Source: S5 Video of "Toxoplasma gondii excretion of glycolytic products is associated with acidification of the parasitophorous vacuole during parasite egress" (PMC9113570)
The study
The authors use live imaging of fluorescent reporters to follow pH in the vacuole in which the parasites replicate, and calcium in parasite and host cell, around the time parasites leave the host cell (egress).

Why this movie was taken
To follow host and parasite calcium together with the vacuole reporter. A human foreskin fibroblast (HFF) was loaded with the red calcium dye Cal-590-AM and infected with RH-RatpH-RGECO parasites, which carry the red calcium indicator RGECO in their cytosol and ratiometric pHluorin in the vacuole space. Filming starts after zaprinast, a chemical used to induce egress; the medium appears to be Ringer's buffer with calcium. Left: merge. Middle: red channel (captioned RGECO; Cal-590 is probably also seen here; brighter means more calcium). Right (caption misprints 'left'): pHluorin excited at 410 nm, shown yellow; it shows where the reporter is, and its brightness also depends on pH. Printed clock gives each channel's time; 75 frames, about 2.5 s apart, about 3 min 7 s. Scale bar 10 µm.

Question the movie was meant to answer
Do the red calcium signal and the vacuole pHluorin signal change after zaprinast, where, and when relative to each other?

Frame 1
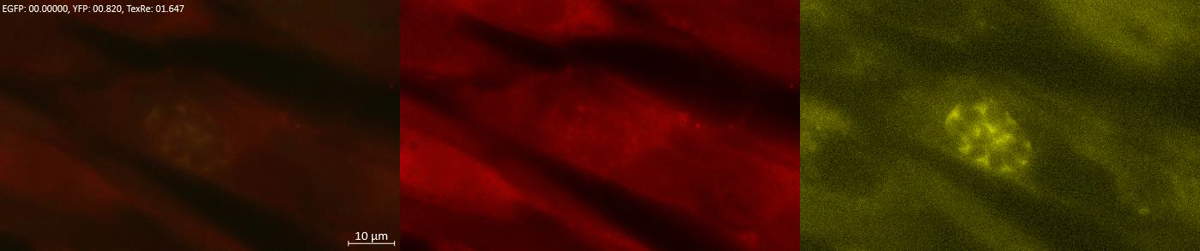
A human fibroblast is hosting *Toxoplasma* tachyzoites that have multiplied inside a parasitophorous vacuole. The membrane around this vacuole separates them from the host cytosol but, in other work, passes small solutes through pores. The parasites secrete pHluorin into the vacuole space, and it outlines a compartment about 17 µm long and 11 µm wide: bright lace-like seams surround darker gaps that are probably the packed parasite bodies, which exclude the reporter. The continuous meshwork with a sharp edge suggests an intact vacuole still holding its contents.

Zaprinast is already present. It is known to block parasite phosphodiesterases, so cGMP rises and activates protein kinase G, which drives calcium release. Calcium then triggers microneme secretion, including the pore-former PLP1, and motility, leading to egress. The experiment asks how parasite and host calcium change relative to the vacuole reporter.

Calcium still looks near rest. The red signal is diffuse across this fibroblast and its neighbours, probably mostly Cal-590, and the vacuole barely stands out from it, so RGECO in the parasites is probably still dim. Neighbouring cells are as bright or brighter, which may reflect dye loading and cell thickness as much as calcium. The 410 nm image alone cannot give pH, so this frame serves as a baseline.

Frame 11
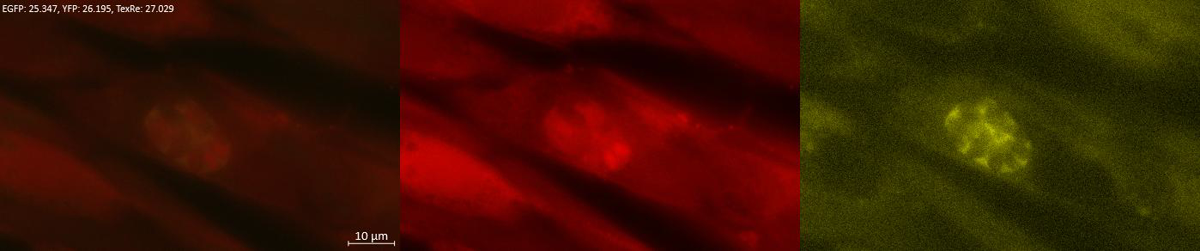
The parasites have begun their calcium response to zaprinast. For about the first 15 s the red signal in the vacuole creeps up only slightly. Rounded bodies then become faintly visible at about 19–22 s and are distinctly bright by 27 s. Because the rise is concentrated in parasite-sized lobes within the vacuole, it is best explained by RGECO in the parasite cytosol, probably reporting release from internal stores downstream of protein kinase G. The response is uneven: parasites at the end facing the host's probable nucleus are brightest, so they may be responding earlier or more strongly, although focus could contribute.

Cal-590 in the neighbouring fibroblast below, where no vacuole is visible, started to climb before 10 s and has gained about a third, as much as the vacuole's average. The infected host's cytosol and the other fibroblasts gain roughly 5–20%. A direct effect of zaprinast on fibroblasts, or slow dye activation, could give such a shared rise, so host changes at this stage are not specific to infection.

The pHluorin meshwork keeps its outline and stays confined, and its slight dimming matches that of the cells around it, as bleaching would. Parasite calcium therefore rises before any visible reporter loss or parasite exit.

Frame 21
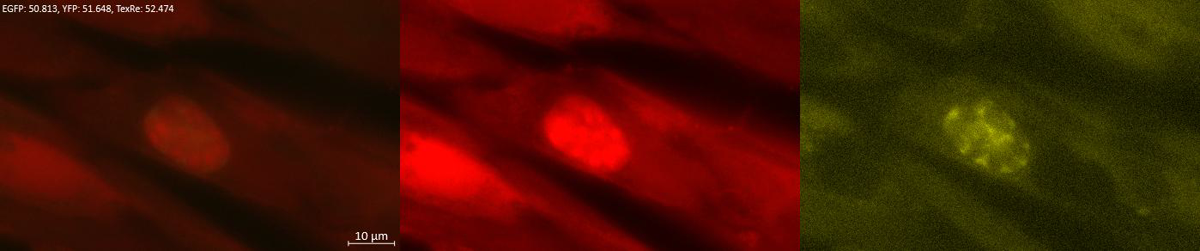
The calcium response has spread from a few parasites to nearly the whole vacuole, and it is now sustained. Between about 27 and 32 s, parasites at the opposite end from the first responders brighten sharply, leaving a dark gap between lit bodies. That gap largely fills by about 40 s, and RGECO then holds level at about twice its starting brightness to 52 s. This catching-up supports staggered timing rather than focus alone as the cause of the earlier unevenness. Each parasite probably crosses its own threshold for store release as cGMP signalling builds. In extracellular parasites, zaprinast releases stored calcium and external calcium enlarges the response (PMC4850295), but the movie cannot separate these sources. The merge, which is not saturated here, shows the same plateau, so it is not a display limit.

The infected fibroblast shows no matching surge: its probable nucleus has gained about a third and its outer cytosol about a fifth. The neighbour below, without a visible vacuole, has nearly doubled in step with the parasites. Fibroblasts can therefore respond without a vacuole, perhaps to zaprinast itself, and nothing yet points to a host signal triggered by the vacuole.

The pHluorin meshwork remains confined and dims only as the surrounding cells do. High parasite calcium has therefore lasted more than 10 s without visible vacuole rupture or egress.

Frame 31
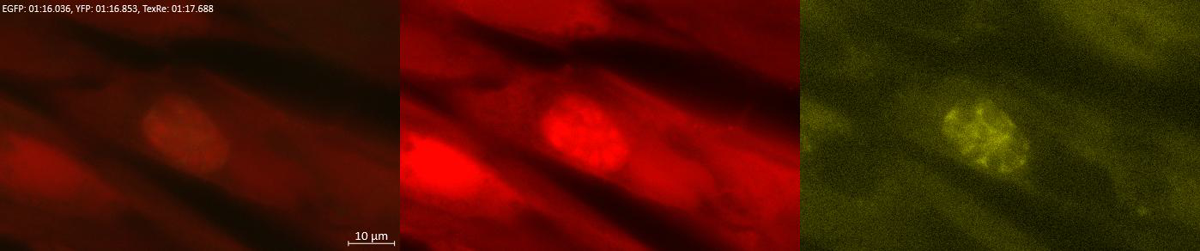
The host fibroblast now appears to join the response, well after its parasites. The cytosol beside the vacuole brightens gradually between about 52 and 77 s, most clearly in a smooth oval with a darker rim that is probably the host nucleus, where Cal-590 can also report calcium. This slow rise, without a spike or a wave visibly spreading from the vacuole, suggests gradual calcium entry or store release. Zaprinast acting on host phosphodiesterases could contribute, as could parasite activity. Continued dye activation or focus drift remain possible, and the neighbouring fibroblast is also bright, so a link to infection is unproven.

The parasites hold RGECO high but slightly below its peak, and darker seams separate their bodies again, perhaps as pumps begin to offset calcium release.

The pHluorin remains confined in its meshwork, so the vacuole shows no reporter loss or egress roughly 50 s after parasite calcium first rose. Elevated parasite calcium alone has not opened it immediately.

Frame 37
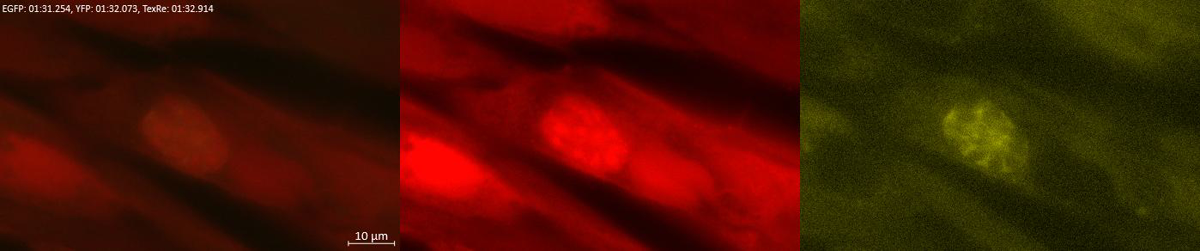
The host's slow calcium rise is now mainly in its probable nucleus, while the parasites hold their plateau and the vacuole stays closed. Cal-590 there gains roughly another 10%, in small steps with no spreading front, but the cytoplasm beyond it has nearly levelled off and the cytosol on the vacuole's far side has fallen back from a low peak near 1:10. The host is therefore not filling evenly with calcium. Local release or entry balanced by removal could give this, though the changes are small, and dye or focus effects remain possible.

RGECO stays high throughout the vacuole and sags only slightly, so release and entry probably roughly balance calcium removal.

The pHluorin seams between parasites shift from a looped mesh toward a more radiating pattern and fade somewhat at the end nearest the probable nucleus. The parasites are probably making small movements that redistribute the thin fluid spaces between them, since the outline stays fixed, although a focus change could look similar. The total reporter signal above the surrounding host is about the same as at the start, with no clear spill into the host, so about 65 s after parasite calcium first rose there is still no clear sign of rupture or egress.

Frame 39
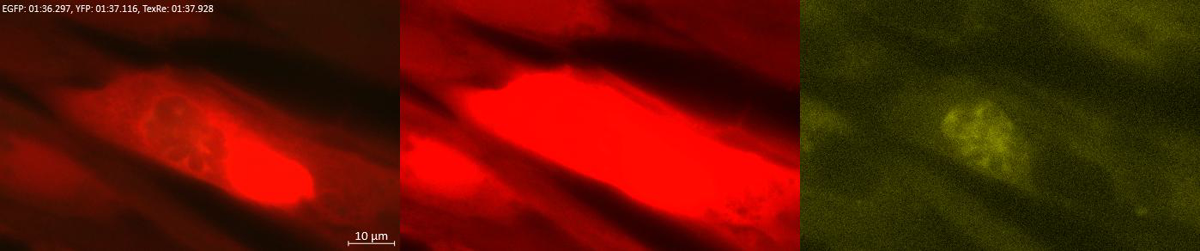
The infected fibroblast abruptly floods with calcium, and its vacuole begins to lose pHluorin at essentially the same moment, about 75 s after the parasites began to respond. Within one 2.5 s step, Cal-590 surges in the probable host nucleus beside the vacuole and in the cytosol around it. By the next step it has spread along the cell, reaching the far side of the vacuole before the other end of the cell. The earlier slow rise may have been a prelude, but this jump far exceeds it. Neighbouring fibroblasts do not change with it, so an infection-linked trigger is likely. Host store release, or calcium entry through a damaged plasma membrane, could each explain it, and the retained dye argues against wholesale host lysis.

The pHluorin in the vacuole, steady against the host until about 1:29, starts to fall at 1:32–1:34. A thin crescent of host cytosol just outside the tip facing the nucleus brightens as it does. Acidification alone would not put signal outside, so leakage is the better reading, with PLP1 a candidate pore; a slight bulging of the vacuole could add to the crescent. Which came first, leak or surge, is not resolved.

In the merge, the parasites now stand as darker bodies against the bright host. This need not mean their calcium fell, and the red panel is too saturated to tell. Bright seams first appear between them at the nucleus-facing end, perhaps dye or calcium reaching the vacuole space.

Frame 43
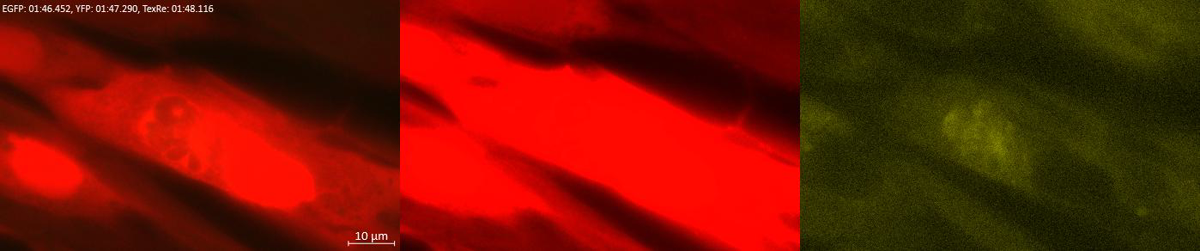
Calcium is no longer rising only in the infected fibroblast: two neighbours now respond. The host's Cal-590 stays high and fills more of its length over about 5 s. The neighbour below, level since about 0:55, then brightens sharply at 1:43–1:48, most strongly in its probable nucleus, and the one beyond the host's upper end rises steeply over the same seconds. The fibroblasts across the dark gap on the other side stay dim. A delay of about 5–10 s would suit a signal passed between cells, such as ATP released from a stressed host or messengers through gap junctions, but no front is seen leaving the host, and staggered responses to zaprinast remain possible.

The vacuole keeps losing pHluorin. Its signal above the surrounding host has dropped by about a third since the host surge began, the seams blur as their contrast falls, and the faint rim of reporter persists just outside the nucleus-facing tip. Slow leakage with mixing inside the vacuole fits this best, although acidification would also lower the 410 nm signal. Bleaching and focus are poor explanations because the surrounding cells hold steady and the host and parasite outlines stay sharp.

The parasites remain inside as darker bodies whose arrangement shifts a little, so they may be moving. There is still no visible egress.

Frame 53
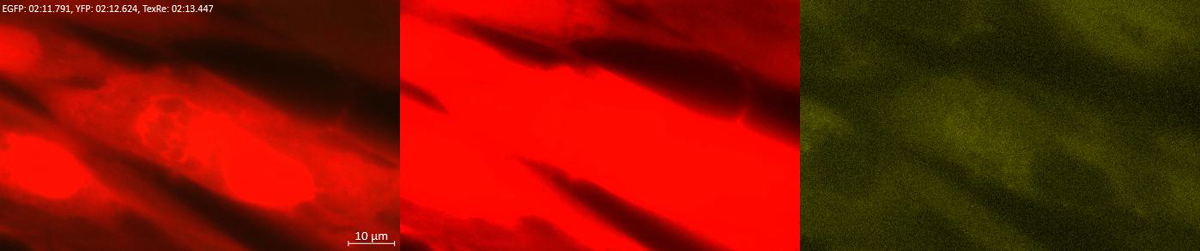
The vacuole has now lost most of its reporter, the end of a smooth decline that began with the host's calcium surge. Half of the pHluorin signal above the host is gone by about 1:57 and two thirds by 2:12; the pattern is still recognisable at 1:52 and by about 2:04 only a faint diffuse patch remains. Surrounding cells hold steady, which argues against bleaching. A fall over tens of seconds suits a protein escaping through pores and diluting into the host. In other work, wild-type parasites make the vacuole membrane leak a fluorescent protein soon after zaprinast, and parasites lacking PLP1 do not (PMC6294395). Acidification also lowers this reporter's 410 nm signal and may contribute.

The host's Cal-590 strengthens further along the cell before levelling off, so its plasma membrane still retains dye. The neighbour below stays bright. A fibroblast across the dark gap, quiet until about 2:00, now brightens, about 25–35 s after the host. This later, more distant response strengthens the case for a signal relayed outward, though it does not prove one.

The parasites rearrange: a large rounded profile at the vacuole's far end with a bright centre collapses to a crescent, and bodies near the host nucleus are lost in glare. They are probably moving in place, and none has visibly left. A small bulge also appears on the host's edge beside the vacuole at about 2:02.

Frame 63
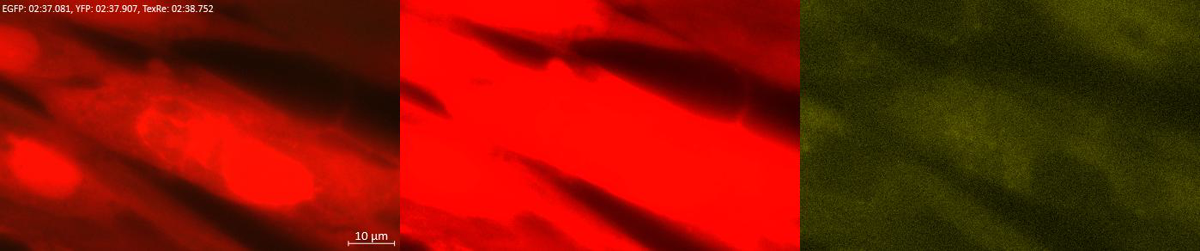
The cells now differ in pace: the neighbour below recovers clearly, while the infected fibroblast's calcium falls only slightly. Cal-590 in the neighbour's probable nucleus falls slowly, its saturated area shrinking by more than half over about 25 s, and its cytosol dims by about a fifth. That suits a transient cleared by pumps and exchangers. The host's cytosol dims by less than a tenth and its nucleus stays saturated, which fits continuing calcium entry or poor removal in a damaged cell that still retains dye; slow dye loss or bleaching could account for part of either decline. The fibroblast across the dark gap meanwhile completes its rise by about 2:25 and stays bright.

The pHluorin pattern does not return. The last of the loss is over by about 2:20, leaving a faint haze where the vacuole was. Lasting loss fits dilution through an opened membrane better than a brief pH change or focus shift, though sustained acidification remains possible.

The parasites stay grouped as poorly resolved darker bodies, with no clear exit. On the host edge below the vacuole, the small bulge that formed earlier draws back by about 2:35. On the opposite edge another bulge grows from about 2:20. Swelling and retraction are what membrane blebs do, though a parasite pushing outward is not excluded for the one still growing.

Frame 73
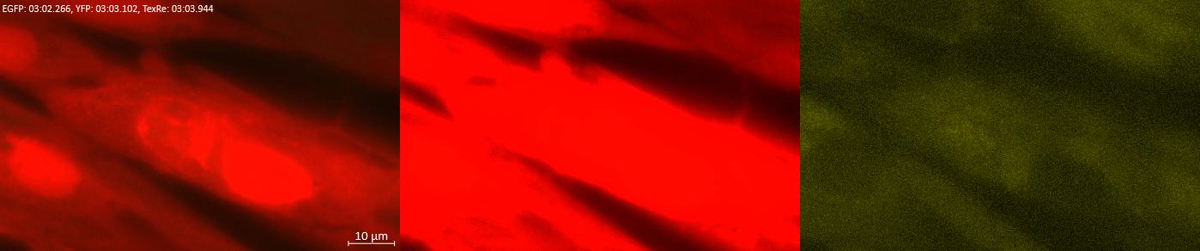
The infected fibroblast continues a slow recovery, although its calcium remains far above the starting level. In the merge, its cytosol loses nearly another tenth, the saturated part of its probable nucleus contracts slightly and its edge sharpens. A darker gap between nucleus and vacuole becomes clearer, and the parasites there are seen as dark bodies with brighter rims. Slow calcium clearance would do this, as would gradual dye loss or bleaching. The neighbour's nucleus keeps dimming only until about 2:45 and then holds level, still well above its earlier plateau, so its recovery is incomplete.

Another fibroblast region, below the responding neighbour, brightens again between about 2:37 and 2:53, after a first rise at about 1:48–2:07. This late second rise would suit a signal relayed outward or a delayed response to zaprinast.

The bulge on the host's edge becomes rounder and more distinct and reaches about 4 µm across. It holds Cal-590 and shows no parasite-shaped outline, so a membrane bleb is now more likely.

pHluorin remains a faint haze with no recovery, and the parasites stay grouped. Roughly a minute after most of the reporter was lost, egress is still not visible.

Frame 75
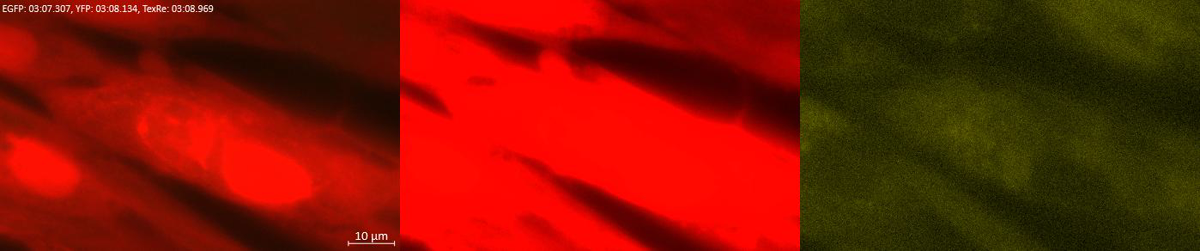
The system has largely settled, and the recording ends with no visible egress. Over these last 5 s, Cal-590 stays high in the infected fibroblast, and its probable nucleus and the neighbour's change no more than frame-to-frame flicker. Any calcium recovery is therefore slow. The bulge on the host's edge, which had been widening slowly, changes little, as a membrane bleb near its full size might.

The parasites remain grouped beside the host nucleus as dark bodies with brighter rims, and pHluorin is still only a faint haze. Together with the rim of signal that appeared outside the vacuole, more than a minute without recovery favours reporter escape through a damaged vacuole membrane, but some acidification cannot be excluded from the 410 nm signal alone.

The movie thus shows parasite calcium rising first, then, about 75 s later, the host surge and the start of reporter loss together, within one 2.5 s step of each other. The loss then takes about 45 s to run its course, while other fibroblasts respond in turn. This order is compatible with parasite calcium driving membrane damage, but does not prove it. Why the parasites have not left is unclear; they may simply need longer.

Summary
*Toxoplasma* parasites grow in a vacuole whose membrane separates them from the host fibroblast's cytosol. Zaprinast is known to raise parasite cGMP, activating protein kinase G and releasing calcium, which drives secretion (including the pore-former PLP1) and motility. Here, RGECO rises in some parasites at about 19–27 s and in nearly all by 40 s, reaching about twice its start, while pHluorin stays in the spaces between them. A neighbouring fibroblast with no visible vacuole nearly doubles its Cal-590 signal over the same time, so part of the response is not specific to infection. The infected host creeps up, then surges at about 1:35–1:37. At essentially the same moment the vacuole starts to lose pHluorin and a thin rim of signal appears just outside its nucleus-facing tip. Half the reporter signal is gone by about 1:57, little remains by 2:20, and it does not return. This probably reflects reporter escape through a damaged vacuole membrane. Two neighbours surge by 1:43–1:48 and a fibroblast across a gap at about 2:00–2:20. The host retains dye and high calcium, falling only slowly, while the neighbour below partly recovers. At 3:08 the parasites remain grouped, without visible egress.

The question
Largely answered for this one cell. Both signals change. The red signal rises first within the vacuole (27 and 52 s frames), then mildly in the host (1:16), then strongly throughout it (1:36). Vacuole pHluorin, measured against the host around it, is steady until about 1:29 and begins to fall at 1:32–1:34, within one 2.5 s step of the host surge; its decline then takes about 45 s (1:46 and 2:12 frames). So parasite calcium leads by about 75 s, and host surge and reporter loss start together. Which of those two comes first is not resolved. Cause is not shown: RGECO and Cal-590 share a channel that saturates, 410 nm alone cannot measure any acidification that accompanies leakage, and there is no untreated control.

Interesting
1. The host surge and the vacuole leak begin together, and both are first seen around the vacuole's nucleus-facing end. One membrane-damage event may open the vacuole and set off host calcium, or the host surge may weaken the vacuole. I am confident of the coincidence, not of the cause. PLP1-deficient parasites, which in other work do not make the vacuole leak after zaprinast (PMC6294395), calcium-free medium and faster imaging would test this.

2. Fibroblasts respond in turn: the host, two neighbours 5–10 s later, and one across a gap about 25–35 s later. The host may pass on ATP or gap-junction messengers, or zaprinast may act on each cell separately, as the early rise in one neighbour suggests it can. The timing is clear, a relay uncertain. Apyrase, gap-junction blockers and uninfected zaprinast-treated monolayers would distinguish these.

3. The vacuole leaks for at least a minute and a half without any visible exit, while the host keeps its dye and forms bulges, one of which draws back, as blebs do. In the study's S3 and S4 videos of another vacuole, the measured pH falls before egress and parasites scatter about 45 s after zaprinast. Here the parasites rearrange but stay, so they may be delayed or stalled. I am moderately confident. Dual-excitation pHluorin, a pH-insensitive vacuole marker and longer filming would test this.

